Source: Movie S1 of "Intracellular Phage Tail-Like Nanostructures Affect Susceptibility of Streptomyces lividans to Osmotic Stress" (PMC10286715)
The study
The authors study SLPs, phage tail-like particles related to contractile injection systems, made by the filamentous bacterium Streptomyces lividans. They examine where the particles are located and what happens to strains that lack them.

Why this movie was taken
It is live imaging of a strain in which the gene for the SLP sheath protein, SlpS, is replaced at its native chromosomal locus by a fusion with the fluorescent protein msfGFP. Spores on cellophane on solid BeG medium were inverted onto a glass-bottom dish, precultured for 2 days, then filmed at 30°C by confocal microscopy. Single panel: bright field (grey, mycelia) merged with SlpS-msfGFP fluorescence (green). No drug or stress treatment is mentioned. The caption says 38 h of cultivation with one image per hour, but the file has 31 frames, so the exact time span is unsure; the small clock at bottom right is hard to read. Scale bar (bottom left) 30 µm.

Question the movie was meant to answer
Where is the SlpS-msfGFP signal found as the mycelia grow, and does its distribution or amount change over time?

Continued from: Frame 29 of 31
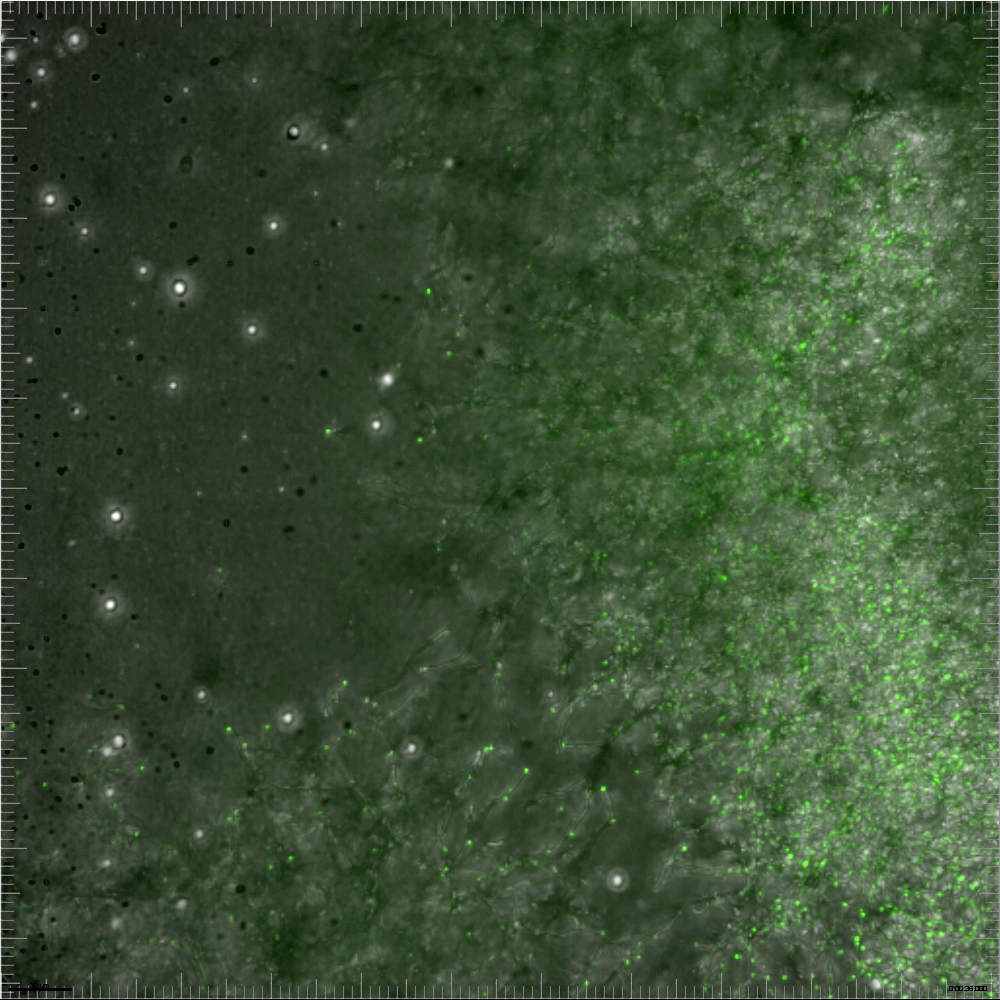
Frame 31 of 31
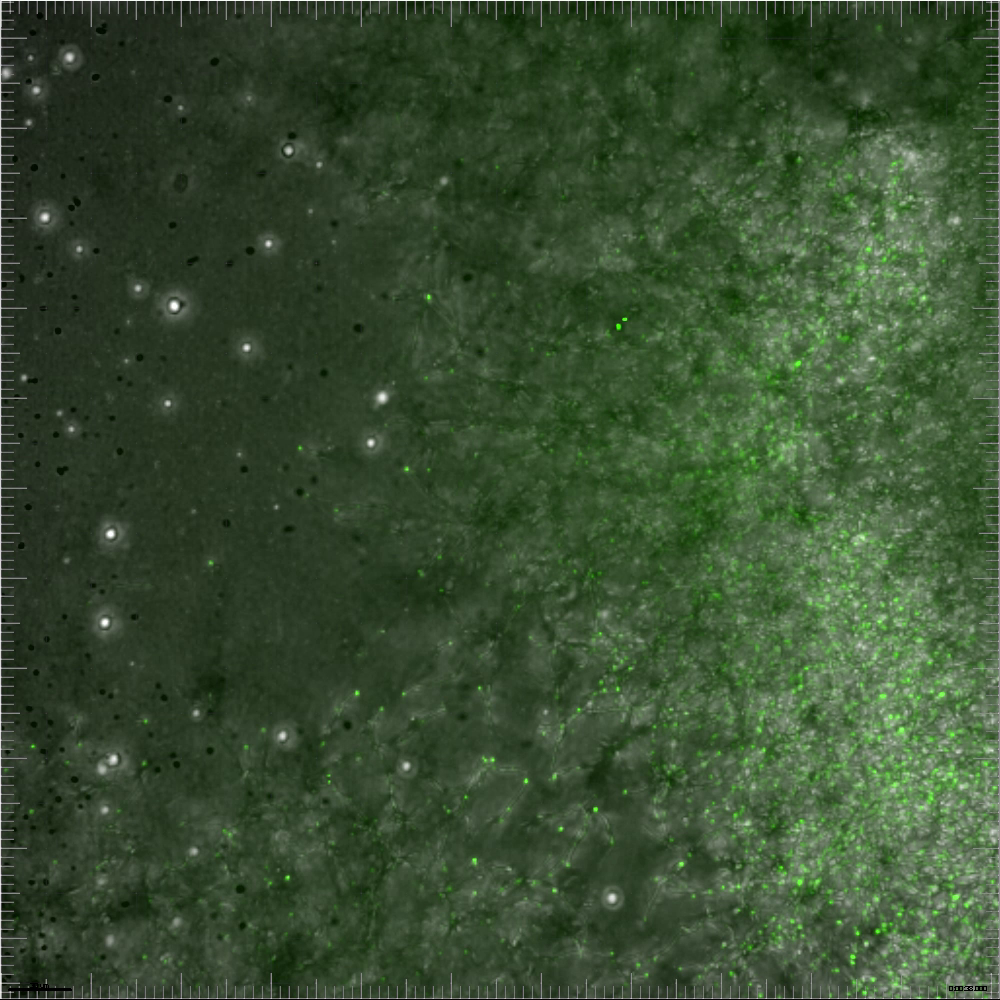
The mycelium is still growing at its tips as the clock reaches 38, and SlpS keeps accompanying several of them. After drift correction, foci ahead of the larger colony advance about 6–11 µm over two clock steps. Two at the facing colony's margin gain roughly 8–10 µm. A hypha entering the gap carries SlpS at or near its extending end, with more foci behind. The brightest gap focus stays at the tip of its nearly stalled hypha. Growing tips with SlpS and a near-stationary tip with SlpS thus coexist to the end.

A very bright pair appears over the larger colony in this last frame, where only one faint focus showed an hour earlier. Arriving debris or a focal change is as plausible as sudden sheath assembly.

Across the movie, SlpS stays punctate and mainly hypha-associated, at tips, along shafts and throughout the mats. In another species, *S. coelicolor*, tagged sheath foci were likewise seen inside hyphae, not outside them, and stayed largely static or moved only short distances (PMC10066040); the foci that travel with tips here go further than that. Growth evidently adds SlpS-bearing mycelium, but signal per hypha shows no reliable trend, and broad release is not seen. Neither sheath contraction nor single free particles could be resolved here.

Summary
*Streptomyces lividans* spreads by extending hyphae at their tips while making SlpS, the sheath protein of its phage tail-like particles. The clock runs from 8 to 38, so the 31 hourly frames span roughly 30 h. At 8 h two dense mats already hold many SlpS-msfGFP foci, and sparse marginal hyphae carry foci at tips and along shafts. Between 8 and 24 h (frames 1–17) marginal tips advance about 4–7 µm per hour, many with an apical focus. From 12 to 26 h one focus creeps only about 7 µm while its tip grows to some 50 µm ahead, so SlpS is also left behind in older segments. Between 27 and 28 h the facing colony slides by 10–25 µm and most of its sharp foci blur out, limiting tracking there. By 38 h the larger colony's front has moved more than 100 µm after drift correction, and hyphae from both sides occupy the gap. Probably SlpS assembles or clusters in the cytoplasm, some near growing apices, but assembly itself was not resolved.

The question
Partly. Location is answered fairly well: SlpS is punctate and mainly hypha-associated, at tips, along shafts and throughout the mats (frames 1, 9 and 17 are clearest). The pattern persists to frame 31 without visible broad release, which favours an intracellular location, although bright field cannot separate inside from outside the wall, nor detect dim single particles. Distribution changes mainly because growth carries or adds foci into new territory, while others stay parked (best seen in frames 5–19). The amount is only hinted at. In a fixed area of the facing mat, visible foci about double from 8 to 20 h even after allowing for the darkening bright field, while the larger mat's interior stays nearly constant to 20 h. More hyphae filling the same area, focus shifts and saturated foci prevent a per-hypha measure.

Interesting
1. Some foci track tips while others park. Large assemblies might be held by the apical growth machinery, then trapped or tethered behind it. Confidence is moderate to high for the two behaviours, low for the cause. Imaging every minute with labelled DivIVA, membrane and DNA, plus photobleaching of tip foci, would separate retention from reassembly.

2. Apical SlpS and growth seem uncoupled. In frames 1–5 one hypha extended well without a visible apical focus; in frames 10–13 a focus stayed at an apex that hooked back; in frames 21–31 a bright focus stayed on a tip advancing only about 1 µm per hour. Retention at the apex may not depend on how fast it extends. Confidence is moderate. Single-hypha tracking of SlpS in microfluidics, compared with an *slpS* deletion, would test this.

3. From 28 h (frame 21) to the end, the facing mat shows about a fifth of its former sharp foci, and more haze. Dispersal of sheath protein or lysis are possible, but the loss came in one step, together with the displacement, so defocus is much likelier. Confidence in a biological change is low. Z-stacks with a constitutive fluorophore, a viability dye and an unlabelled-strain control would decide.

